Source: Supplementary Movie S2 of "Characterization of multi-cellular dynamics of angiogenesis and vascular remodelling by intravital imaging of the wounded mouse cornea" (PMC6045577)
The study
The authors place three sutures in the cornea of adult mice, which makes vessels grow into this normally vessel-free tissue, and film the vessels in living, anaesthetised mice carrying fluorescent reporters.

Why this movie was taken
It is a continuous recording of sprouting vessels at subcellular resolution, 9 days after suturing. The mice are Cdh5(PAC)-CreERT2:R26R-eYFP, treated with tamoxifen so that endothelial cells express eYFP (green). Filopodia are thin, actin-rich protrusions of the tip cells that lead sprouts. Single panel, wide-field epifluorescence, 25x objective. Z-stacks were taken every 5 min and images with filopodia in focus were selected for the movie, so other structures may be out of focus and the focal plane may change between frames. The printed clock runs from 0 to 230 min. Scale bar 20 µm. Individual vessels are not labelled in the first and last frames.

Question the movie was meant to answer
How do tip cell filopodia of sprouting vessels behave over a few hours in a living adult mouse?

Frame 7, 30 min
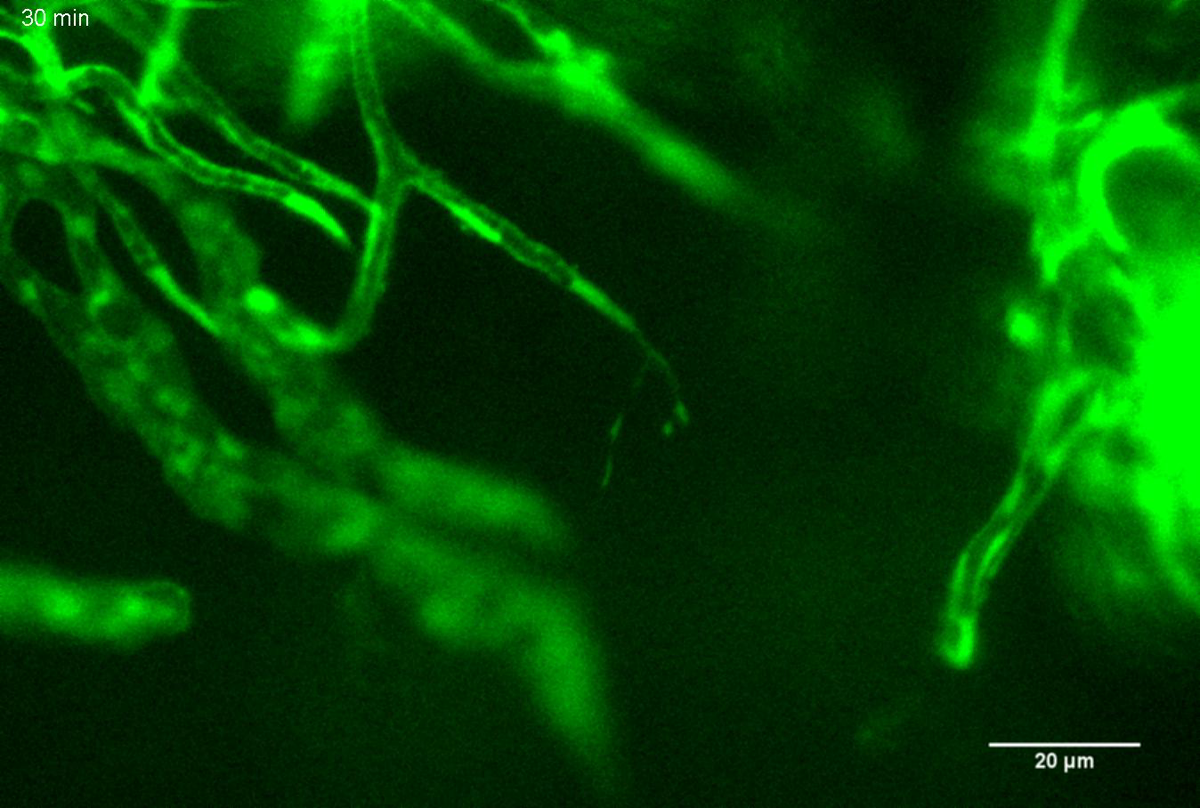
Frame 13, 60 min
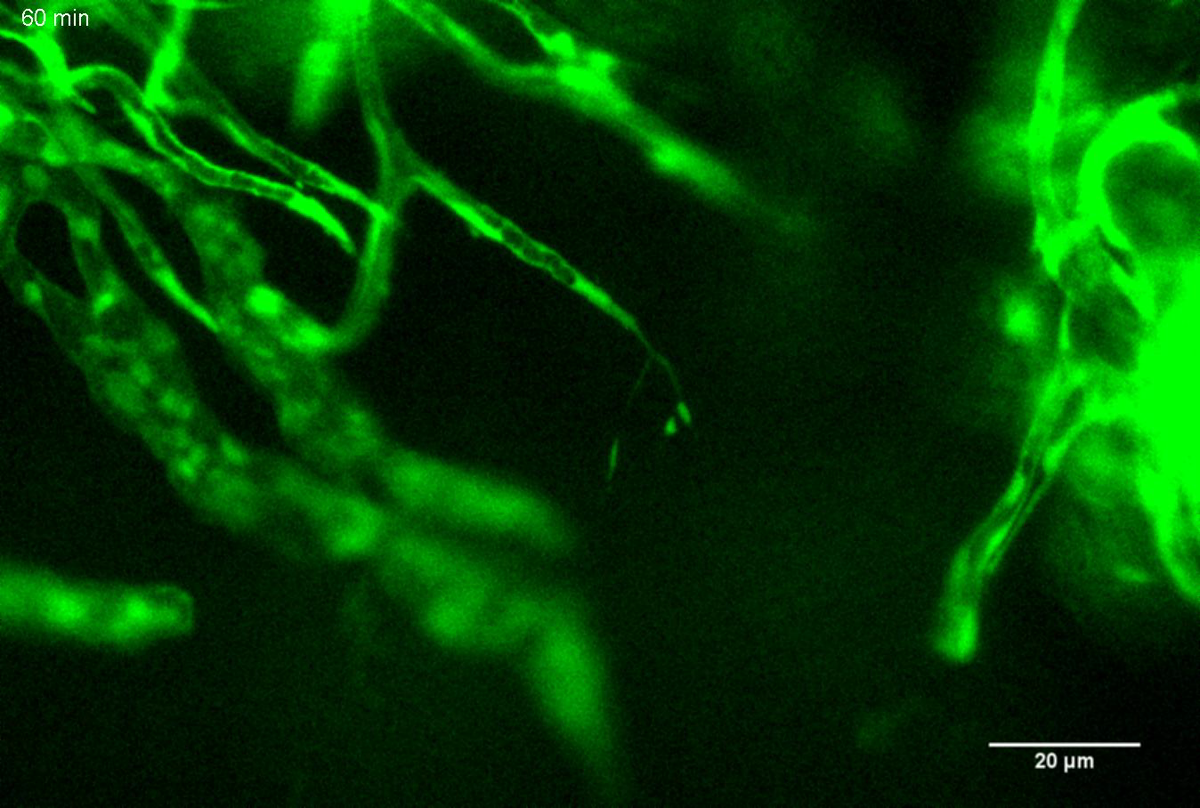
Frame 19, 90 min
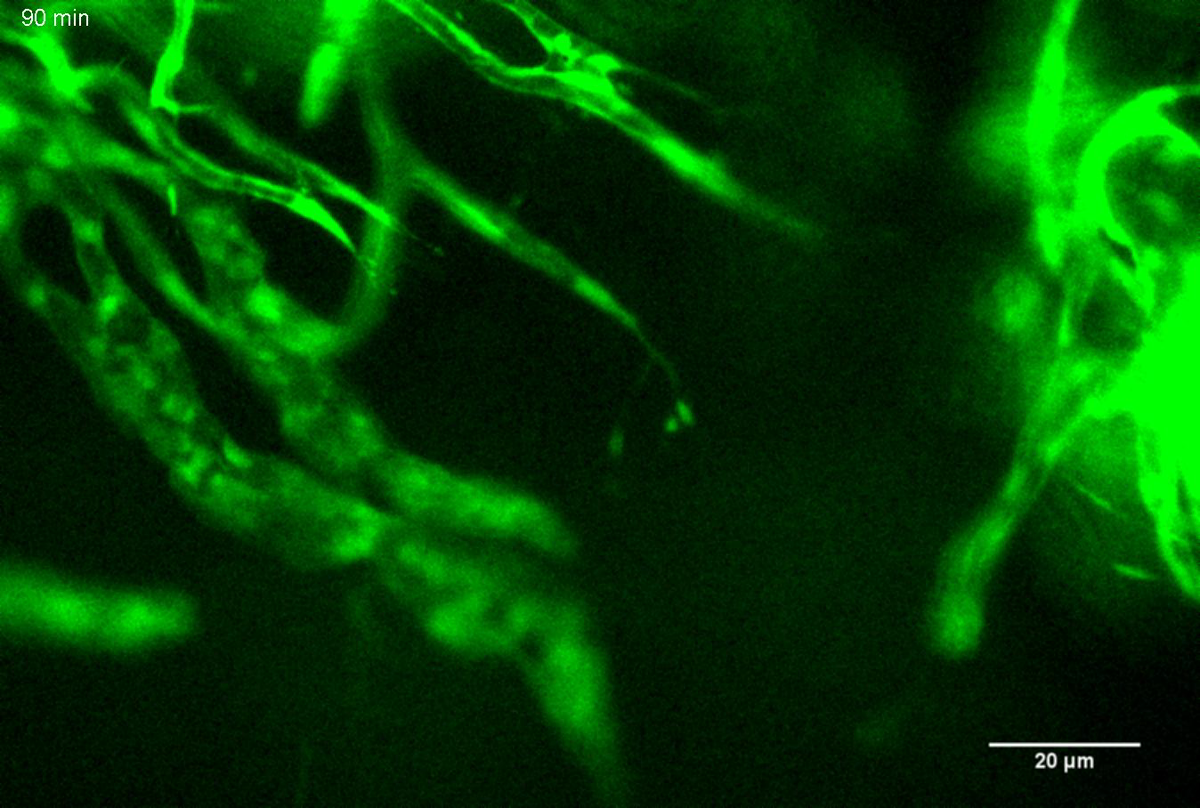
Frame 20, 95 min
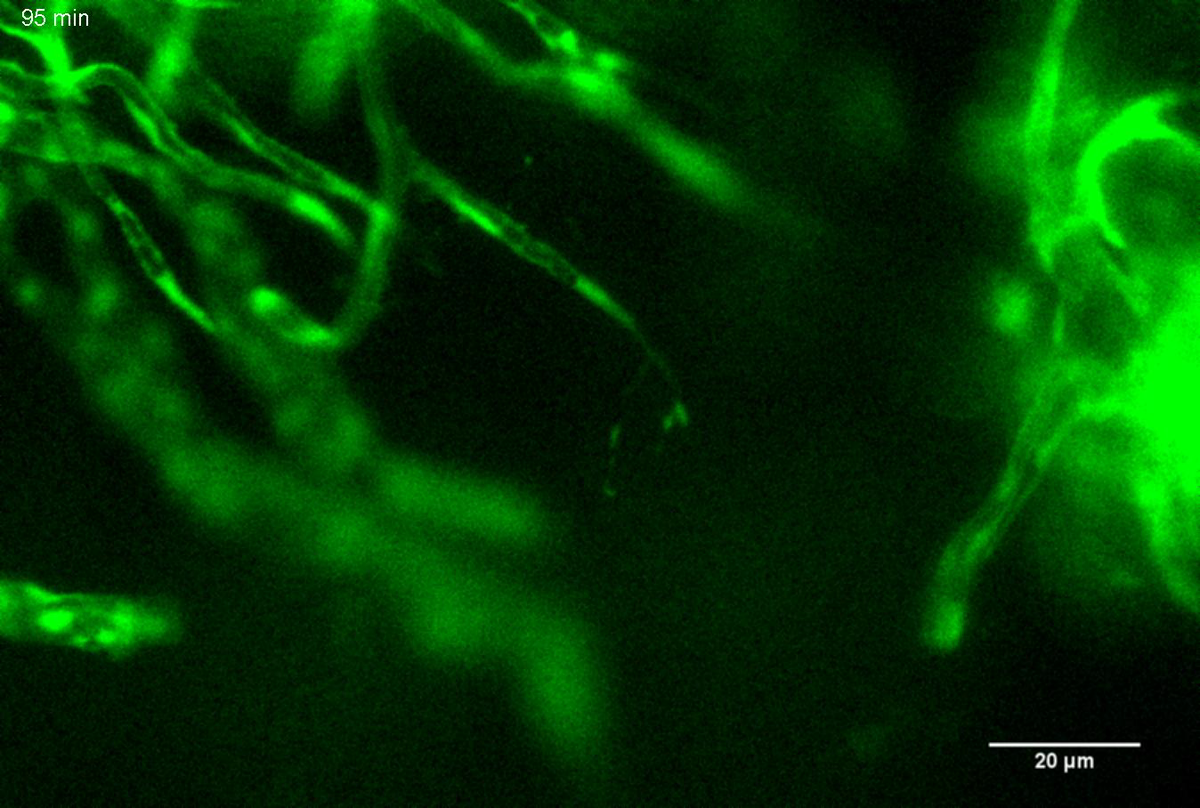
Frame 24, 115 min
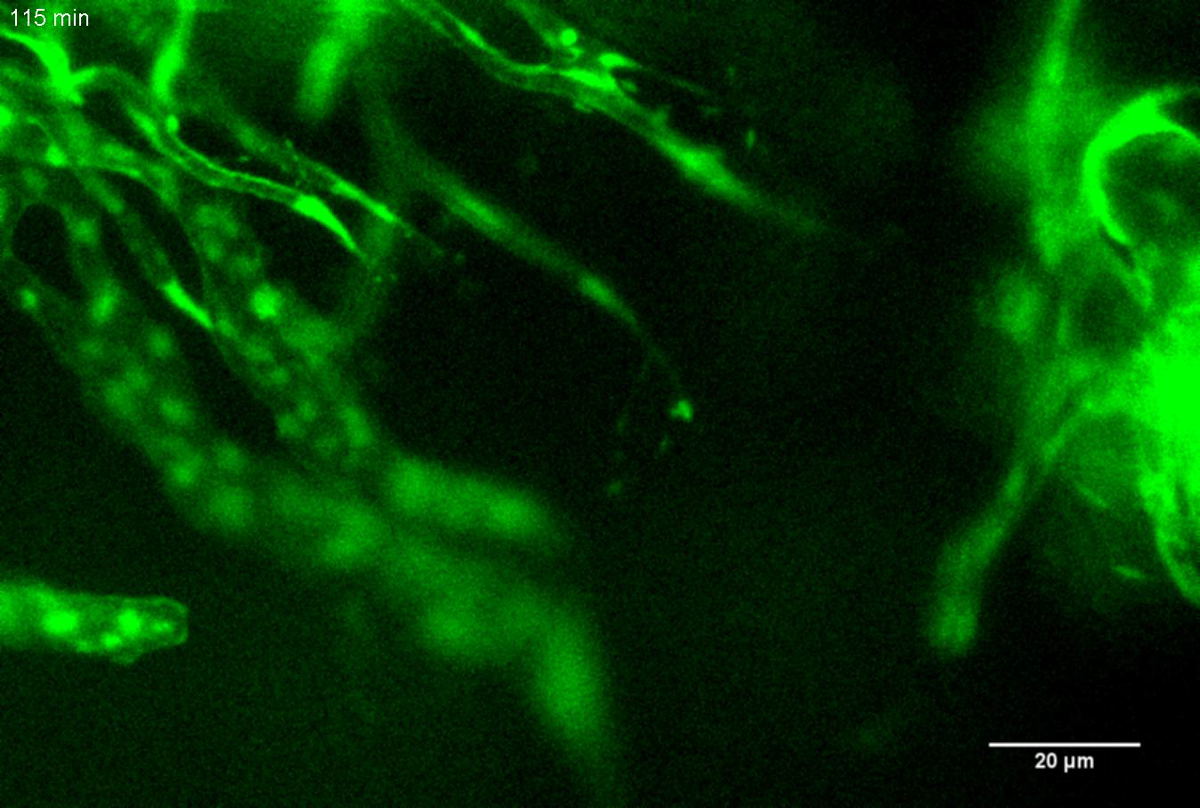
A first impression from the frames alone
Swellings travel back along a filopodium whose end does not retract. Two successive swellings slide toward the cell at about 0.1 µm/min while the far end stays at about 19-20 µm from the fork. The bead on the sister arm stayed still during part of this time, which argues against tissue drift. Filopodial actin flow measured in HeLa cells is over 20 times faster, so a simple ride on unloaded actin does not explain the movement. It could be membrane or cytoplasm returning down an anchored process, retraction of a second process lying against the first, or an actin clutch slowed by grip on stromal matrix.

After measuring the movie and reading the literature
Beads slide back along a possibly still-anchored filopodium
In a new blood vessel of a living mouse eye, two thickened spots slid slowly back toward the cell along one thin finger of its leading cell, while faint signal remained at the finger's far end and a small bead seen there later hardly moved.

What cannot be settled comes first: whether the process is continuous and anchored needs full z-stacks and membrane and actin markers, which this movie does not have. Averaged frames went partly against it: just behind swelling 1, and along most of the outer arm at the end, no connecting shaft is detected.

What is seen is robust. Two of two successive swellings on the long arm of one tip cell slide toward the cell. The first goes from 12.7 to 7.5 µm from the fork at 0.122 ± 0.005 µm/min, the second from 17.9 to 9.3 µm at 0.079 ± 0.002 µm/min. Focus terms lower the speeds by 5-16% but do not remove them. The sister-arm bead is static over the same frames, so drift is not the cause.

The far end is the weaker half. Before about 85 min it is only a faint signal at 19-20 µm, above background in averaged frames. A distinct bead is then seen there and moves only 0.009 µm/min.

The behaviour is selective. Of nine beads or bead phases tracked in this cell, three move back and six stay or nearly stay, including a small bead at 15.3 µm on the same arm while swelling 2 moves. This speaks against a conveyor that carries everything inward.

The simplest reading is a retraction bulb: the edge moves out, a swelling appears 1-3 µm behind it (2 of 2), then draws back and leaves a very thin strand. A second process retracting along the first is a close rival; the swellings share one line, but two processes within about 0.5 µm could not be told apart. The reader's actin comparison is correct in number, since HeLa filopodial actin flow is 2.5 µm/min, but it does not identify a mechanism here.

The file has faults: frame 47 copies frame 45, and frame 25 is probably out of order.

The source paper mentions only extension, branching and regression. Fig. 5C shows this cell at 50-min steps and calls successive structures tip 1. Fig. 1 and Supplementary Fig. 1 do not show it. The other two movies cannot test it. The nearest opened paper has patches moving back in tip-held HeLa filopodia, about 15-24 times faster. What remains new is slow backward movement of cytoplasmic swellings in one tip cell of one adult mouse: a new case of a known kind, cause untested.

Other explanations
1. Retracting end of a second process lying on the first (about 0.33). For: visible shaft ends at swelling 1; no strand detected beyond. The lateral test cannot exclude it: the swellings lie on the same line (at 9-11 µm -0.09 and +0.01 µm, at 11-13 µm 0.02 and 0.18 µm), but they are 0.7-1.6 µm wide, so two processes within about 0.5 µm would look like one. 2. Ride on actin flow slowed by an adhesion clutch (about 0.12). For: steady directed motion. Against: the small bead on the same arm stays still while swelling 2 moves, so not everything on the arm is carried; HeLa filopodial actin flow is 2.5 ± 0.9 µm/min, 20-32 times faster. Slow values exist: myosin X patches at 0.66 nm/s, about 0.04 µm/min, after ROCK inhibition in SMIFH2-treated cells. 3. Focal-plane sweep along a tilted process (about 0.06). For: planes were hand-selected and jump; focus terms lower the slope of swelling 1 by 7-16%. Against: slope remains in every model, spacing of the two swellings is 6.7-8.0 µm in frames 7-12, and the static beads on the same arm do not sweep. 4. Left-behind vesicle or migrasome-like remnant (about 0.04 as a whole explanation): fits the end bead after the shaft fades, not the moving swellings.

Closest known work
Nearest: PMC6689027 (passages opened), HeLa filopodia held at the tip by a bead while myosin X patches move back at 31 nm/s. Same: held end, backward-moving material. Differs: protein patches, culture, about 15-24 times faster. What is left as new: cytoplasmic eYFP swellings moving back at 0.08-0.12 µm/min in one adult corneal tip cell in vivo. PMC2518865 (passages opened): viruses and actin move back at 2.2-2.5 µm/min; external cargo. PMC5651867 (passages opened): multi-cycle elongation with new extension from an adhesion at the former tip; no swelling travelling back. PMC8960877 (passages opened): tracer beads move back at 150 nm/s. PMC3496552 (passages opened): fixed human brain tip cells, microvesicles on filopodia; cites terminal swellings in VEGF120 retina; no dynamics. PMC7934951 (passages opened): model with retraction in short rapid bursts to the nearest adhesion, unlike the slow motion here. PMC2910478 (passages opened): whole filopodia move sideways or rearward, not swellings along them. PMC12365025 and PMC11473597 (openings only): migrasomes on retraction fibres.

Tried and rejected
Tissue drift: rejected (sister bead static). Focus as sole cause: unlikely, slopes fall by 5-16% but remain. Separating two parallel processes by lateral position: inconclusive, below resolution. Unbroken strand: averaged frames do not show it behind swelling 1 or late. Uniform inward transport of the whole arm: rejected, small bead at 15.3 µm static. Scale error: bar 150 px for 20 µm. Frames 25 and 47 excluded. Ten literature searches found no report of slow backward swellings in endothelial filopodia in the openly searchable literature, which is not proof of absence.

